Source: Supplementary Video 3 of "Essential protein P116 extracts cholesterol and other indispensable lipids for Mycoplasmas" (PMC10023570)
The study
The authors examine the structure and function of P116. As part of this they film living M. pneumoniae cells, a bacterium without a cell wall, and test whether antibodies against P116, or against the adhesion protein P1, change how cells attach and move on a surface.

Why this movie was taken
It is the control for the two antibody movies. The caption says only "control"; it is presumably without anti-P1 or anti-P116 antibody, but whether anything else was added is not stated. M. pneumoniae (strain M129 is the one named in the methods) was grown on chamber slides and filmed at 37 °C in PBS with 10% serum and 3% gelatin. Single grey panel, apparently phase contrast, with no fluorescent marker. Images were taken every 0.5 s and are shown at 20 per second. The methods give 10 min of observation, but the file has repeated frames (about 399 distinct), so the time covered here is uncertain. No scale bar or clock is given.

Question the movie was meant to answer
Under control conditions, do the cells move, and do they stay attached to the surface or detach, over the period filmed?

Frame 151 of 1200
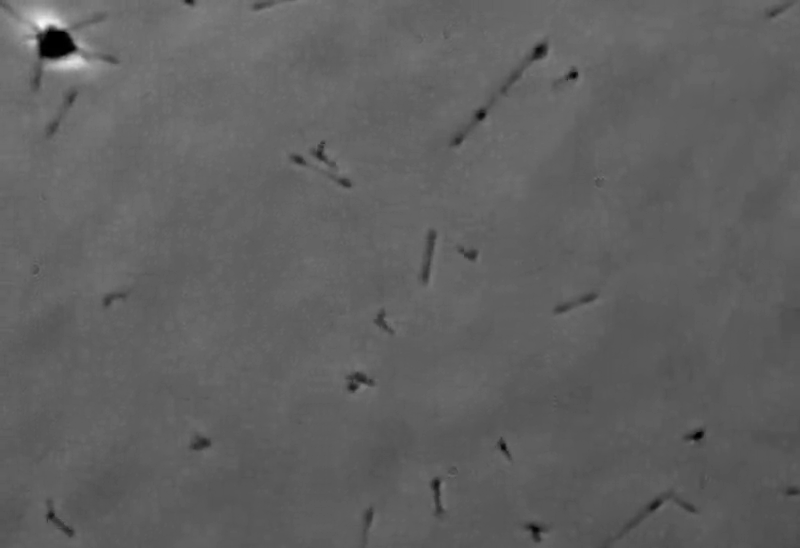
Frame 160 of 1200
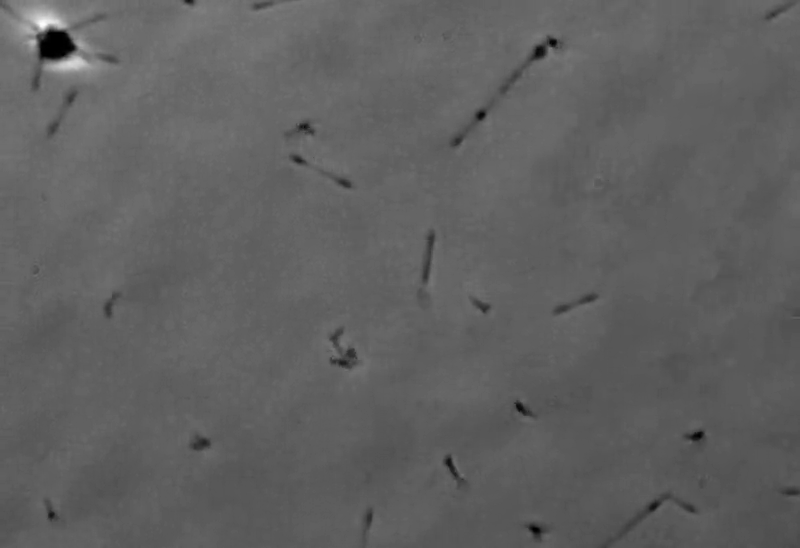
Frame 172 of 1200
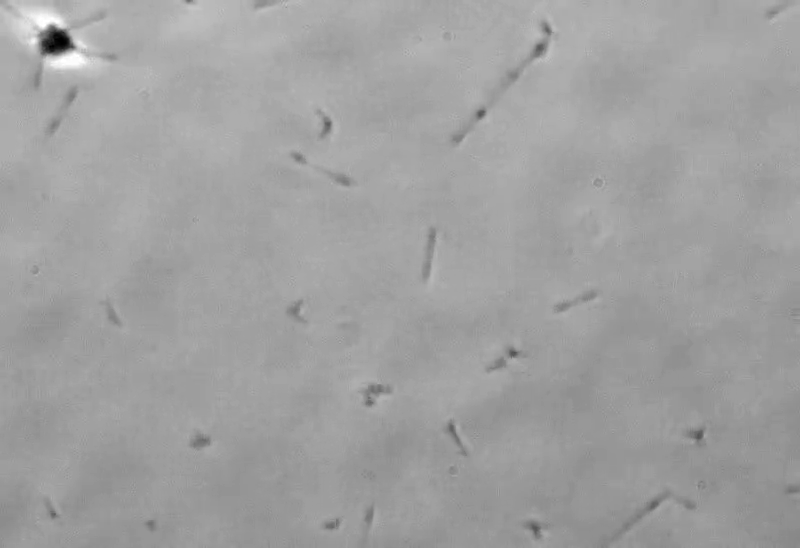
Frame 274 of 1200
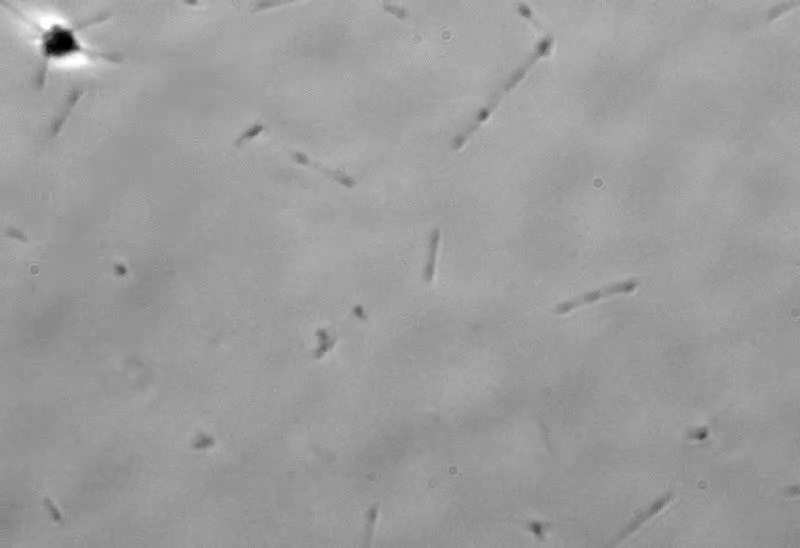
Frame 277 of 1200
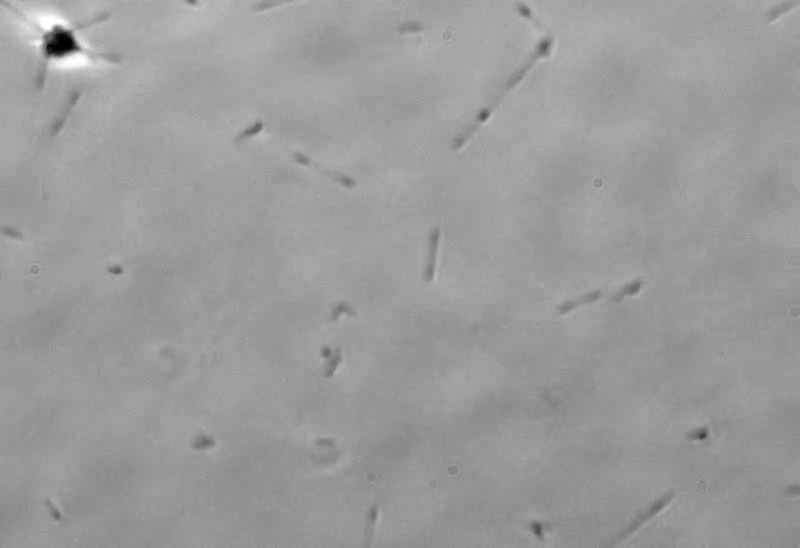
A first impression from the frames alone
Two dense parts of a held body separate slowly by about a sixth. The distance between the dense parts rises while the nearby linked pair does not lengthen, so focus or scale change is a poor explanation. The rise overlaps the period when a small cell is attached at the upper tip (about 160 to 720), and the distance does not return after that cell leaves. Slow pulling with a lasting stretch, early division, or movement of dense contents along the body could each fit. The overlap in time is suggestive, not proof.

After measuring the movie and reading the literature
Surface-held wall-less bacterium slowly stretches and stays stretched
In the control film, one long Mycoplasma pneumoniae body held on the surface slowly lengthened, its two dark beads moving about 18% further apart, mostly while another cell was attached to one end, and it did not shorten after that cell left; why it stretched was not tested.

What is untested comes first. The films have no labels, no force measurement and no clean comparison of bodies with and without a visiting cell, so the cause of the stretch cannot be settled here.

What is seen: one long body in the control film lengthens. Its beads go from 86.4 to 101.9 px apart, +18%, and stay there. Sharp frames alone show it; bumps near frames 760 and 1000 follow focus. Outer edges separate by only 7.8%, and the lower bead ends 4 px nearer its tip. So about two thirds of the bead change is lengthening and most of the rest is dense material moving along the body.

Over three films, 3 of 10 bodies that could be followed stretched lastingly: 1 of 4 in the control, 2 of 3 with anti-P116, 0 of 3 with anti-P1. These are too few to compare treatments. Counter-cases: the control pair became 6% shorter, and one anti-P1 body rose 14% and came back.

The visitor sits on the tip from about 161-165 to 675-679. Stretching is fast at 165-380 and 590-677, but slow at 380-590 with the visitor present, and the fitted onset spans frames 50-170. The arrival coincides with a brightness step. On release there is at most 1 px of recoil. In the anti-P116 film the upper body already lengthened before a visitor, sped up threefold from about frame 121, then slowed with the visitor still attached; a blank frame at 149, possibly antibody addition, falls in that interval. The lower body stretched 20% with no lasting visitor on its free tip, though it was moving just before. So 2 of 2 arrivals go with faster stretching, but handling is a shared confounder.

One of the 3 stretched bodies parted between its ends at frames 341-343, and its pieces looked slack. This suggests tension; recoil was not measured, and two linked cells separating would look the same.

The best account, at about 55%, is slow pulling on a soft cell held at both ends, possibly late division. That gliding supplies force for division is already in print (PMC2759538; PMC8475190). What may be new is the measured lasting stretch of a held body and its overlap with a neighbour's attachment; Hasselbring et al. 2006 was not opened and might show the former. The source passages, Fig. 1, Table I and review file that I examined do not report it. Pixel size and elapsed time are unknown.

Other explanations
1. Focus or scale change as main cause: under 5%. Sharp blocks show the rise and neighbours do not scale.
2. Movement of dense contents in a body of fixed length: about 10% as sole cause; outer edges do separate, but about a third of the signal is of this kind.
3. Handling of the chamber (liquid or light change) as trigger or cause: about 15%. Brightness step at about 165-173 in the main film; blank frame 149 in Supp. Video 2, which the captions link to antibody addition, just before the lower body was measured to stretch (155-299). Against: the upper body there was already lengthening at 21-117 and sped up at about 121, before that blank; other bodies did not respond.
4. Ordinary growth: about 5%; it stops abruptly, but real elapsed time is uncertain.
5. Tilt of a body partly off the surface: about 5%; no depth data.
6. Pull by the visitor as the sole cause: about 5%, because stretching also occurs with no visitor.

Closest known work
Nearest opened: PMC2759538 (passages). It states from earlier M. pneumoniae work that cells stop moving at organelle duplication, then the old organelle resumes gliding and provides the strength to deliver the new one to the opposite pole. Same: gliding pull separates ends. Differs: M. genitalium mutants; no lengthening curve of a held body, no visiting cell in the passages read.
PMC8475190 (passages): says motility seems the primary force facilitating cytokinesis in M. pneumoniae, citing Hasselbring et al. 2006; elongated dividing M. genitalium in electron micrographs.
PMC4923136 (passages): review; organelle formation linked to division, flexible wall-less cells.
PMC8498583 (abstract in search only): stall force about 20-24 pN.
Hasselbring et al. 2006 and Bredt 1968 were not opened and could already show this in live cells.
Left as new, if they do not: a measured slow, lasting stretch of a held body, and its overlap in time with another cell bound to its end.

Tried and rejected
Regression on focus explains the bumps, not the trend. First control tracking used wrong starting coordinates; repeated, where the main right rod still failed after about frame 280 and two Supp. Video 1 tracks failed. Edge detection failed on the pair and left rod, so their total length is not measured. Elastic recoil: none beyond about 1 px. Fixing the onset to the visitor's arrival: fit too broad. A second body at the bottom of the main film extends quickly at 931-991 and is gone as an extended body by about 1015; not measured and not counted. Piece lengths after the break in Supp. Video 2 were not measured.

